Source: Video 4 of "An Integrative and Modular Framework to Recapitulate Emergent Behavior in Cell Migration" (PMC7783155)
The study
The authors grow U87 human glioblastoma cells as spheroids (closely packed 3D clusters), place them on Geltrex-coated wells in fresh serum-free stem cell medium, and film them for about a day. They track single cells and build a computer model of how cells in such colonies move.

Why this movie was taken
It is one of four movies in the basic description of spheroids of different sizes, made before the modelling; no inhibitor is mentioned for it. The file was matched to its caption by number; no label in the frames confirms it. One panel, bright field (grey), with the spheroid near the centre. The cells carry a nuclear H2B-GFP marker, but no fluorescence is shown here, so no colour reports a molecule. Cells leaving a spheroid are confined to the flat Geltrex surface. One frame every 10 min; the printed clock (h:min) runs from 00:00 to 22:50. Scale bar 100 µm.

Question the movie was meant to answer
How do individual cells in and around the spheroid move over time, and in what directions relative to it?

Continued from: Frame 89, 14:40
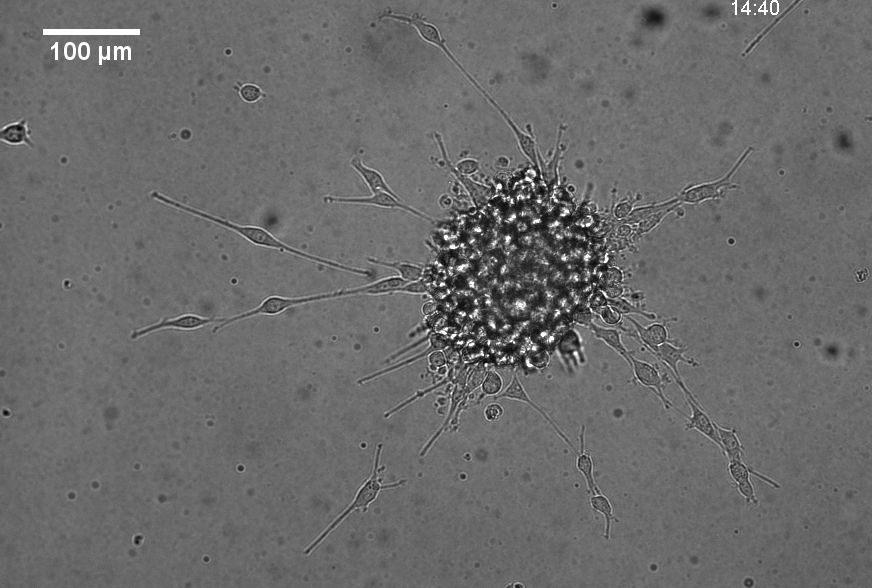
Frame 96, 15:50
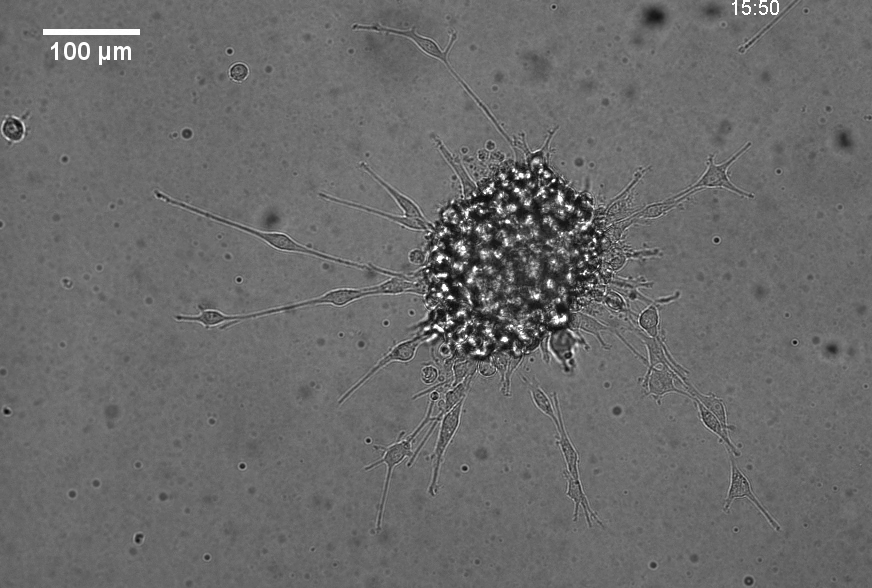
Many departed cells now pull back toward the spheroid, and several keep their outer attachments while doing so. The two cells lying together beyond the upper-left rim slide steadily inward by about 35–50 µm with their outward tips nearly fixed, while the gel around them moves inward only about 3 µm. These arms look like attached tracks along which myosin can probably shift the cell body either way; U87 cells held to narrow adhesive lines oscillate in a myosin-dependent way (PMC3972233).

In the long chain, the second returner travels about 70 µm and joins the inner cells. The outermost withdraws its front late, mostly after 15:20, as its body drifts some 20 µm inward. At the upper rim, the inner cell reaches the spheroid edge and can no longer be told apart there. The lower-left cell loses its long outer process by 15:20, moves about 50 µm inward and touches rim processes while regrowing an outer one, so repolarization is not one-way.

Recruitment continues: lower-left rim bodies enter existing processes, and the newest lower-rim cell moves outward, meeting a cell that reaches inward. The lower-right leader extends a long outward process.

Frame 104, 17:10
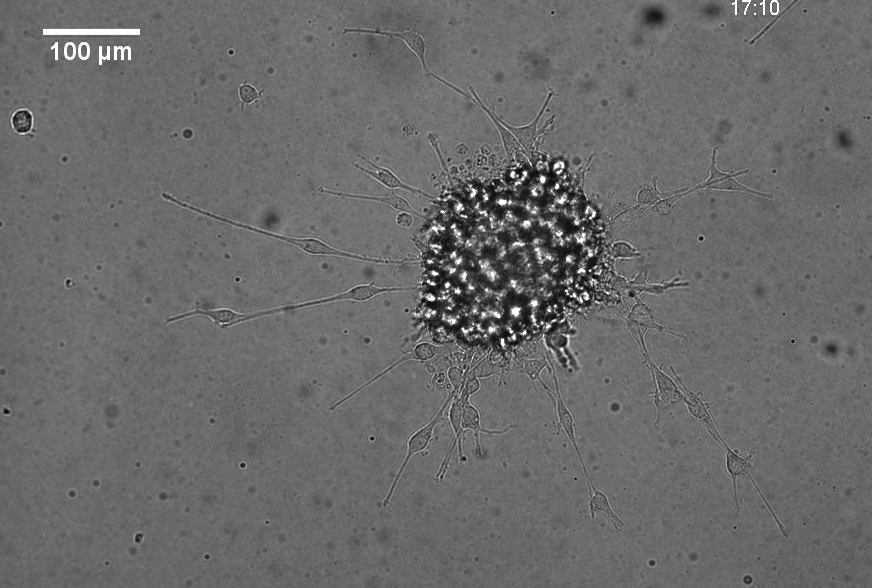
Attached arms keep working as rails for two-way travel, and neighbouring bodies still move in opposite directions. The two cells beyond the upper-left rim reverse again: the upper body moves about 35 µm outward by the end and the lower about 15 µm, while their tips barely shift. On the left, the fast cell does the opposite, sliding about 30 µm inward with its outer tip held and its inner arm reaching the rim. Myosin pulling against stable end adhesions could explain both. The innermost chain cell disappears into the rim as the next follows about 25 µm.

The lower-rim file splits: its leader advances nearly 30 µm, mostly after 16:40, while the two behind slip some 30 µm back, perhaps because a tense contact yielded.

At the upper rim, a cell spreads from about 16:30 along the outer cell's tail, supporting track guidance. It may be the cell that reached the rim there earlier, coming out again. The lower-right leader forks and slips slightly back despite its extending front.

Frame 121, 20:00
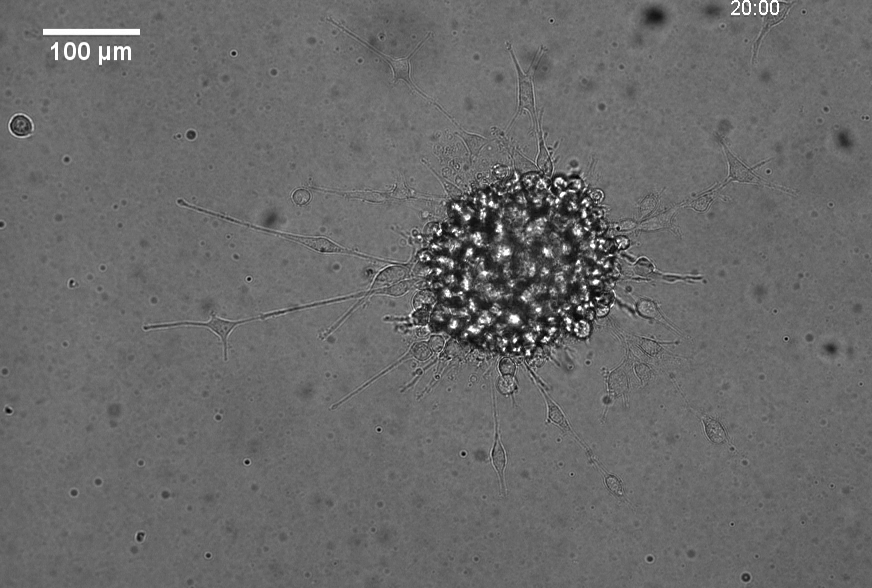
Return to the spheroid dominates below and at lower right, and in the lower-right file the followers go first. They slip inward from about 17:40 and bunch near the rim. The leader holds its ground until 19:00, then loses its long outer process by 19:30 and ends about 45 µm inward, probably because its front adhesion failed. The lower-left bundle draws back to the rim by 20:00, leaving one spindle parked on its thread. The lower leader advances about 50 µm by 19:10, then runs some 65 µm back by 20:00. The gel moves inward only 5–7 µm in these hours, so the cells are moving over it.

Neighbours can thus turn back within the same hours; shared tension or cues from the spheroid may coordinate them, though chance is possible.

Elsewhere, the fast cell approaches the rim by about 18:10, then slides some 25 µm out again along its arms. The upper-rim cell moves about 20 µm outward after 19:30. The outermost left cell stays put while growing a side branch as its inner neighbour slides to the rim. The outer cell of the former detached pair, still rounded, travels about 120 µm to an upper-left process, by crawling or drift. The spheroid hasn't shrunk.

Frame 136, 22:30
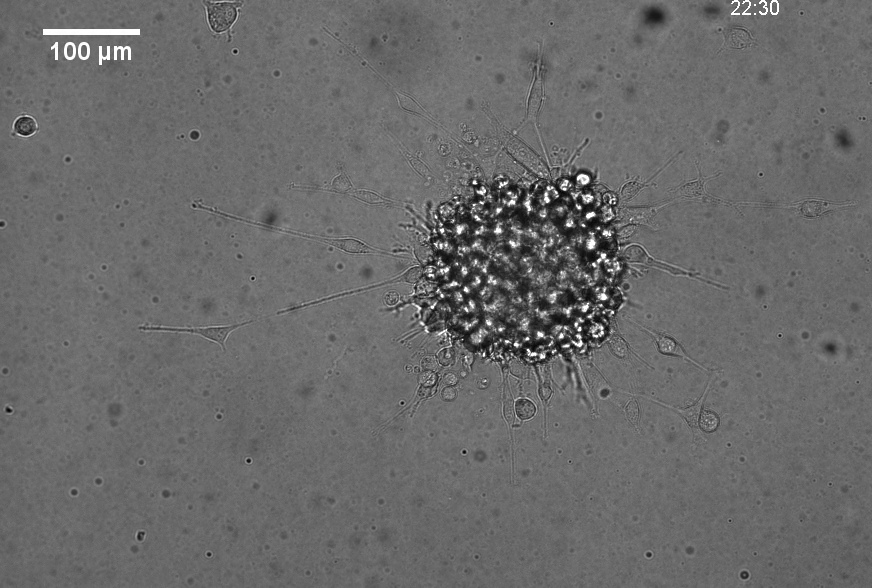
The lower-right cells turn outward again while those below the spheroid keep returning, so the earlier lower-right return was a temporary phase, not a lasting recall. At lower right, the leader stays put and rounds as a follower, probably from the bunch near the rim, moves some 60–70 µm out to touch it. In the upper-right file, probably the old leader advances about 75 µm after a long stall, partly sideways, drawing out a thin tail. Below, a spindle slides about 45 µm inward, mostly between 20:50 and 21:20. The outermost cell there returns some 70 µm by 21:20 and reaches the lower processes by 21:50. Beside it, a separate cell near the rim rounds up between 21:20 and 21:40 and stays smooth and round, either by recoil or on entering mitosis.

Attached arms still permit sliding: on the left and upper left, two bodies move about 25–30 µm inward while their outer tips shift much less. Far out at upper left, a round cell settles by 20:50 and spreads into a many-pronged shape within 20 min, so a cell can grip the matrix without crawling from the rim. Recruitment continues as a long, spread cell appears at the upper rim. Round bodies gather at lower left, either rounded or dying cells. The spheroid remains unshrunk, so cohesion and exchange at the rim persist.

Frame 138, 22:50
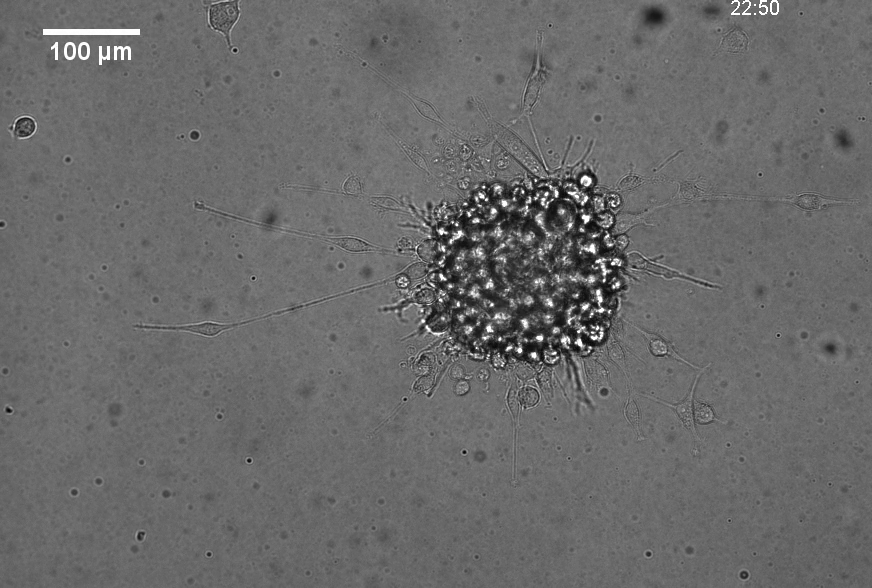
The film ends with cells still swapping protrusions and sliding along attached arms, so the colony hasn't settled into steady dispersal or return. On the left, the outermost cell of the long chain loses its side branch by 22:40 and becomes a spindle. Its body then shifts about 10–15 µm outward, as if traction now falls along one axis. The outermost upper-left cell does the reverse: its long front holds until 22:40, then withdraws some 20 µm as its body slips about 15–20 µm inward, so the front adhesion probably gave way while the rear held. The fast cell hardly moves, its body about 75 µm from the rim and its outer tip still held.

At lower right, the rounded cell touching its neighbour puts out short processes, favouring recoil and respreading over mitosis. The smooth round cell below moves roughly 10 µm inward without dividing, so its state stays unresolved. Fresh straight processes stand at the upper rim, and the spread cell there edges outward. A large round body appears over the spheroid only in the last frame, possibly a bulging cell, but it can't be interpreted further. The spheroid stays intact, its cohesion balanced against limited, reversible escape.

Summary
U87 cells leave the spheroid when traction on the matrix overcomes cell-cell cohesion. Rim cells extended processes by 00:40–01:10, cell bodies emerged by about 03:00, and by 05:20 the fastest cell lay about 190 µm from the rim. Movement was saltatory: a process extended first, then the body moved into it, sometimes at 2–3 µm/min, probably driven by actin protrusion, integrin adhesion and myosin contraction. These molecules weren't imaged.

The same traction hauled the Geltrex inward. Gel that began 100–165 µm from the rim moved about 13 µm by 03:00, nearly 50 µm by 09:50 and about 70 µm by 13:50, fastest before 10:00 and slower later.

Early paths were mostly radial. From about 06:00 some bodies slid inward, and between 10:40 and 13:50 cells made sustained returns of about 100 µm or more, far faster than the gel. Cells turned by replacing one protrusion with another, or reversed along arms still held at their tips. Neighbours' tails and threads probably served as tracks. Return dominated below and at lower right from 17:40 to 20:00, then lower-right cells moved outward again. The spheroid didn't shrink, consistent with limited escape, exchange at the rim and perhaps proliferation.

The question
The movie answers this partly. Outside the spheroid, cells alternate between stalls and surges along mainly radial lines, first outward (00:00–06:10), then in both directions. Sideways turns are rarer; the clearest is the file leader's at 09:00–09:50. The fast cell shows return best: it is far out at 06:10, heading inward by 11:30, nearest the rim around 18:10–18:50 and still about 75 µm from it at 22:50. Neighbouring cells often move in opposite directions at the same time, so no single outward drive explains the paths. Because the gel flows inward by up to about 7 µm/h, slow tracks measured against the fixed view underestimate outward travel over the matrix. Inside the spheroid, overlapping cells can't be followed in bright field, so their movement is unanswered. Cells that merge at the rim can also lose their identity. The H2B-GFP channel could help.

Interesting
First, the matrix flows toward the spheroid from all sides, most strongly near it, and the larger-spheroid movie shows the same. U87 spheroids contract collagen similarly (PMC7192581). Tensed radial matrix could guide cells along radial lines. I'm sure of the motion and fairly sure of traction as its cause. Add beads, block myosin, and film cell-free gel.

Second, bodies slide along arms whose ends stay put. Between 11:30 and 15:50 the fast cell's body moves about 90 µm inward while its outer tip barely shifts. I'm fairly sure of the motion, but not the mechanism. On narrow adhesive lines, blocking myosin reduced U87 oscillation while a dynein inhibitor did not (PMC3972233). Image H2B-GFP with labelled adhesions, then repeat both inhibitions here.

Third, cells repeatedly travel along neighbours' tails and threads, outward and inward (07:40, 13:50, 14:40). These could offer contact guidance or deposited matrix. I'm moderately confident, as radial crowding or tensed matrix could mimic it. Stain for laminin and fibronectin, cut threads by laser, or offer printed lines.

